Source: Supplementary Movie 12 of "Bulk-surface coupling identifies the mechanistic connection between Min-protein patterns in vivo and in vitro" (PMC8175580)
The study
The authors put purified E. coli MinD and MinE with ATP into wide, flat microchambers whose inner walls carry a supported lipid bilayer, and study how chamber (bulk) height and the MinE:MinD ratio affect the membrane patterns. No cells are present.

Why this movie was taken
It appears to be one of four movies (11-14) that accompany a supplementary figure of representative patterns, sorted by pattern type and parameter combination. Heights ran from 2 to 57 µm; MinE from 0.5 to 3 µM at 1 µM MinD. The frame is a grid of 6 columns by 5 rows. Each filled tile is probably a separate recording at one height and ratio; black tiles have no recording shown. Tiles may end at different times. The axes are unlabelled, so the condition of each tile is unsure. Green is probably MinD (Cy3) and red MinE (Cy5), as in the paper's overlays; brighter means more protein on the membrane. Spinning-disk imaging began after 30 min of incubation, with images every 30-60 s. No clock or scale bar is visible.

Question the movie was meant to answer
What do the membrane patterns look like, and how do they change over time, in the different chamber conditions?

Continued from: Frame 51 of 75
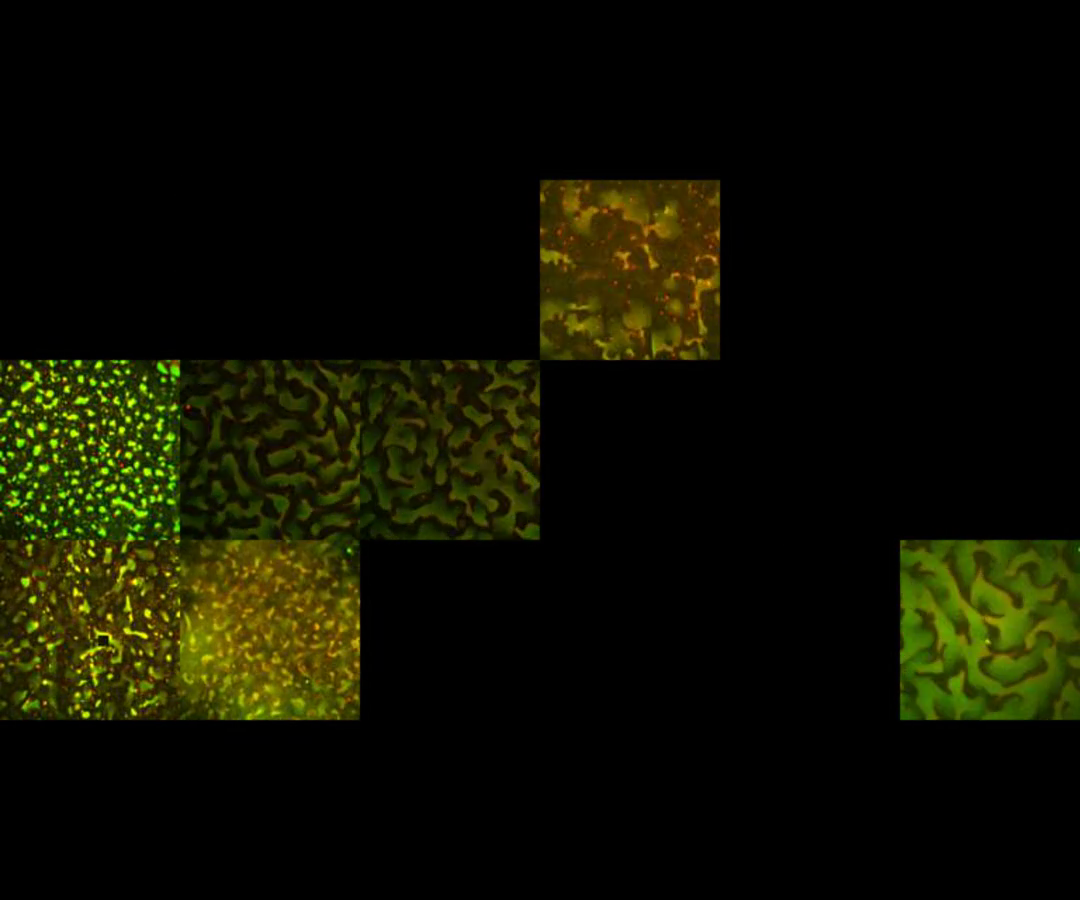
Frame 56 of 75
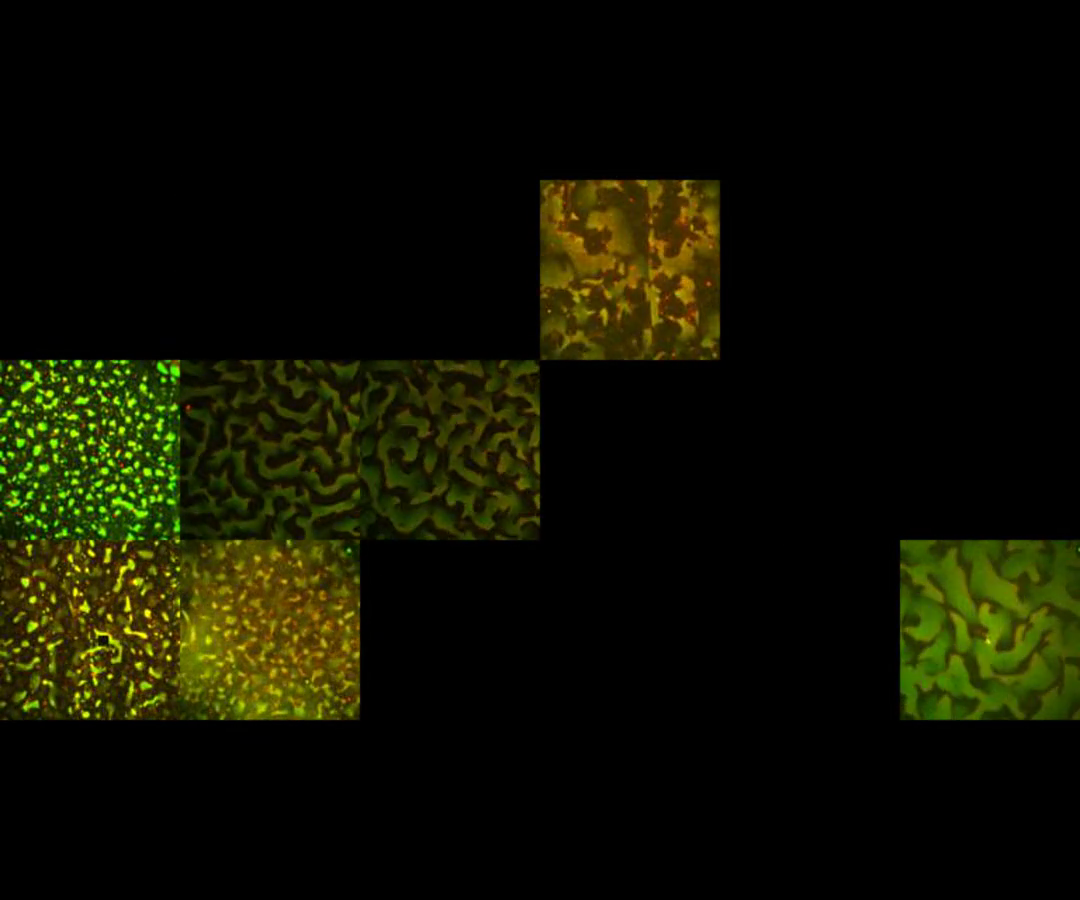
The upper chamber passes through its reloading phase again, showing how quickly MinD retakes membrane once MinE's inhibition fades. Faint MinD patches grow across the nearly empty central zone and merge into broad sheets within a few images. Toward the lower edge, where patches had loaded first, MinD is already breaking into ragged, MinE-edged fragments. That order fits local recovery followed by MinE build-up and detachment, with released MinD probably recharging in the bulk before rebinding. Dark, lobed gaps now separate the sheets, perhaps membrane still too MinE-rich to reload.

In the medium-domain chamber, MinD closes around a small gap, reopens and forms a curl again at nearly the place of the previous hook, about six images later. With six images per turn, the front can be followed around the point, so a small, slightly wandering spiral centre now explains it better than chance encounters. Many other points in both medium-domain chambers keep the same kind of winding, so these patterns are probably crowds of short spirals. The far-side bands look blockier mainly because this image catches another phase of their three-image cycle.

The fine spots and compact islands hold their places, but MinD keeps brightening on and between the fine spots while MinE fades, so that membrane is not at full balance.

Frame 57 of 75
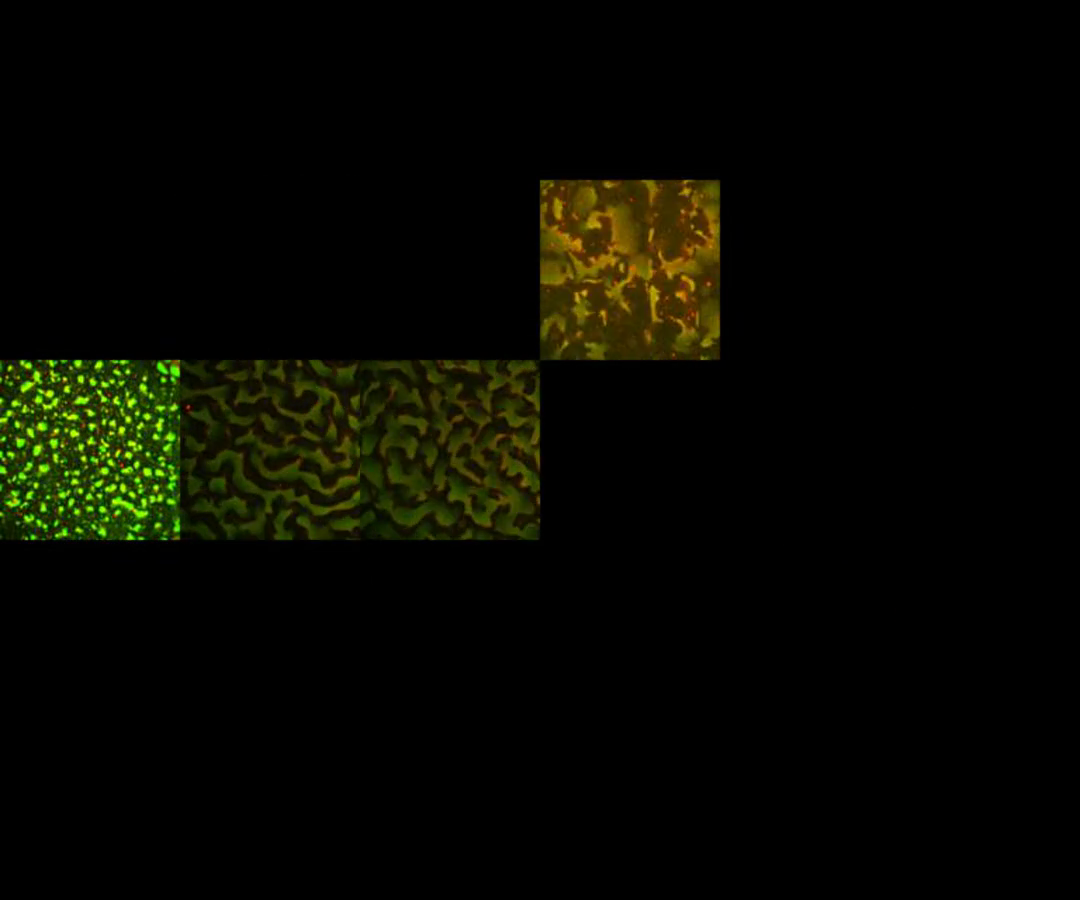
MinE-driven detachment now overtakes MinD reloading in the upper chamber. Within one image interval, the ragged fragments toward the lower edge thin or vanish, and the sheets above shrink to MinE-rich strips as their gaps widen. The membrane that loaded first is also clearing first, which supports the out-of-phase reading: MinE probably accumulates on older MinD domains until ATP hydrolysis outpaces recruitment.

In one medium-domain chamber, MinD fragments join into long, roughly parallel bands. In its neighbour, the curl opens as its inner tip moves on by a fraction of a turn, while the small domains around it also shift at similar width. That is the step expected of a rotating centre within a cycle of six to seven images.

The fine MinD spots keep their places while MinE continues to fade relative to MinD. The compact-island, mixed and far-side chambers go blank at once, background included, which means their recordings have probably ended, not that their proteins left the membrane.

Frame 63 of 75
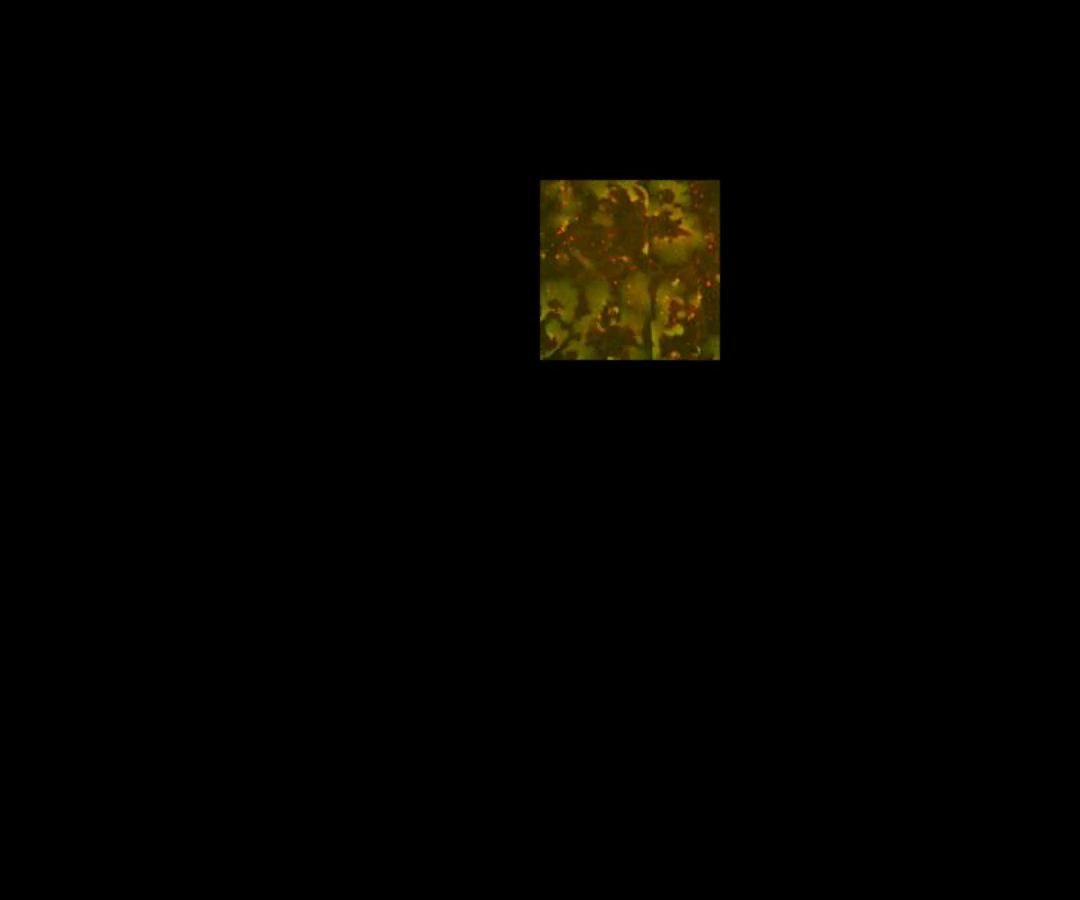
MinD reloads the membrane that MinE cleared first, so the upper chamber has gone from detachment to recovery again. The MinE-rich strips across its centre shrink to short remnants while faint, rounded MinD patches are already appearing toward the lower edge. These patches grow and merge into sheets, now cut by lobed gaps, as much of the upper and central membrane empties. This overlap fits the out-of-phase reading: MinD released from one region probably recharges in the bulk and lands where MinE inhibition has lapsed.

In the banded medium-domain chamber, fronts bend into a hook that opens back into bands, and a full turn there now takes nearly eight images, against four to five at the start. In its neighbour the domains keep reshuffling at similar width and the timing of MinD still winds around the earlier curl. That favours small, lasting rotation centres over passing encounters of fronts. The fine MinD spots, including one elongated body, hold their places to their last image, but MinD has risen further on and between them as MinE fell, so either MinE's hold is weakening or the dyes are changing. These three chambers then go blank together, which probably marks the end of recording, not pattern collapse.

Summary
MinD and MinE keep forming membrane patterns without a cell because ATP-bound MinD recruits itself and MinE to the bilayer, and MinE triggers hydrolysis and release (PMC6922632). Imaging began after 30 min of incubation; at 30-60 s per image, frame 63 would be roughly 30-60 min later, though no clock is visible.

At frame 1 all filled chambers were already patterned. Medium-domain chambers ran repeating cycles with domains of constant width, MinD rising gradually and falling abruptly as MinE followed, which fits travelling fronts. In the two neighbouring ones the cycle slowed from four to five images to about six and a half and eight; in the bright far-side chamber it stayed near three. The upper broad-domain chamber repeatedly lost MinD to thin MinE-rich remnants and reloaded, with a turn lengthening from about six to eight or nine images, until its last image at frame 74. The finest strands moved at first, broke into spots and froze by about frame 35; MinD then brightened there as MinE faded. Compact islands and the labyrinth remodelled slowly. Two chambers faded early, but their faint patterns kept recurring, so the cycle outlasted the signal. Abrupt blanks elsewhere probably mark recording ends.

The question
The movie answers this partly. It clearly shows that pattern type and pace differ between chambers: fine strands that arrest as spots (frames 1, 19, 35, 56); slowly changing islands (1-56) and labyrinth (1-11); MinE-edged domains cycling every three to eight images (1-62); and broad sheets alternating with cleared membrane (1-18 and 1-74). One chamber held mixed scales that became more spot-like.

It does not show how height or MinE:MinD ratio causes these differences, because the tiles are unlabelled. Cycle lengths can be read in images, but not exactly in minutes, and the three-image rhythm could hide a faster one. Bleaching obscures real changes in membrane occupancy. Pattern onset preceded imaging.

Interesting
1. The cycle slowed in three chambers, and in the finest pattern strands broke into spots and stopped (frames 1, 19, 35, 56), after which MinD rose and MinE fell. I am confident of these changes, unsure of the cause: ATP decline, ADP build-up, loss of active MinE or light damage could contribute, and bleaching alone cannot slow a cycle. Compare illuminated and unexposed regions, vary ATP regeneration, add fresh MinE, and measure turnover of the spots by FRAP.

2. In the upper chamber, membrane toward the lower edge loaded and cleared two to four images before the centre on turn after turn (frames 19-63). I am confident of the phase offset; coupling through the bulk is a guess. Image faster, map local phase, and vary height or bulk viscosity.

3. A curled MinD domain dissolved and re-formed near the same place about once per cycle (frames 35, 43, 49, 56), with the timing of MinD winding around that point; similar points persisted for tens of images elsewhere. Medium-domain patterns are probably crowds of small spiral centres, in line with spirals being common in confined chambers (PMC5217063). Moderate to high confidence in the rotation; whether defects pin the centres is unknown. Image faster, track the centres, and check lipid fluidity at them.

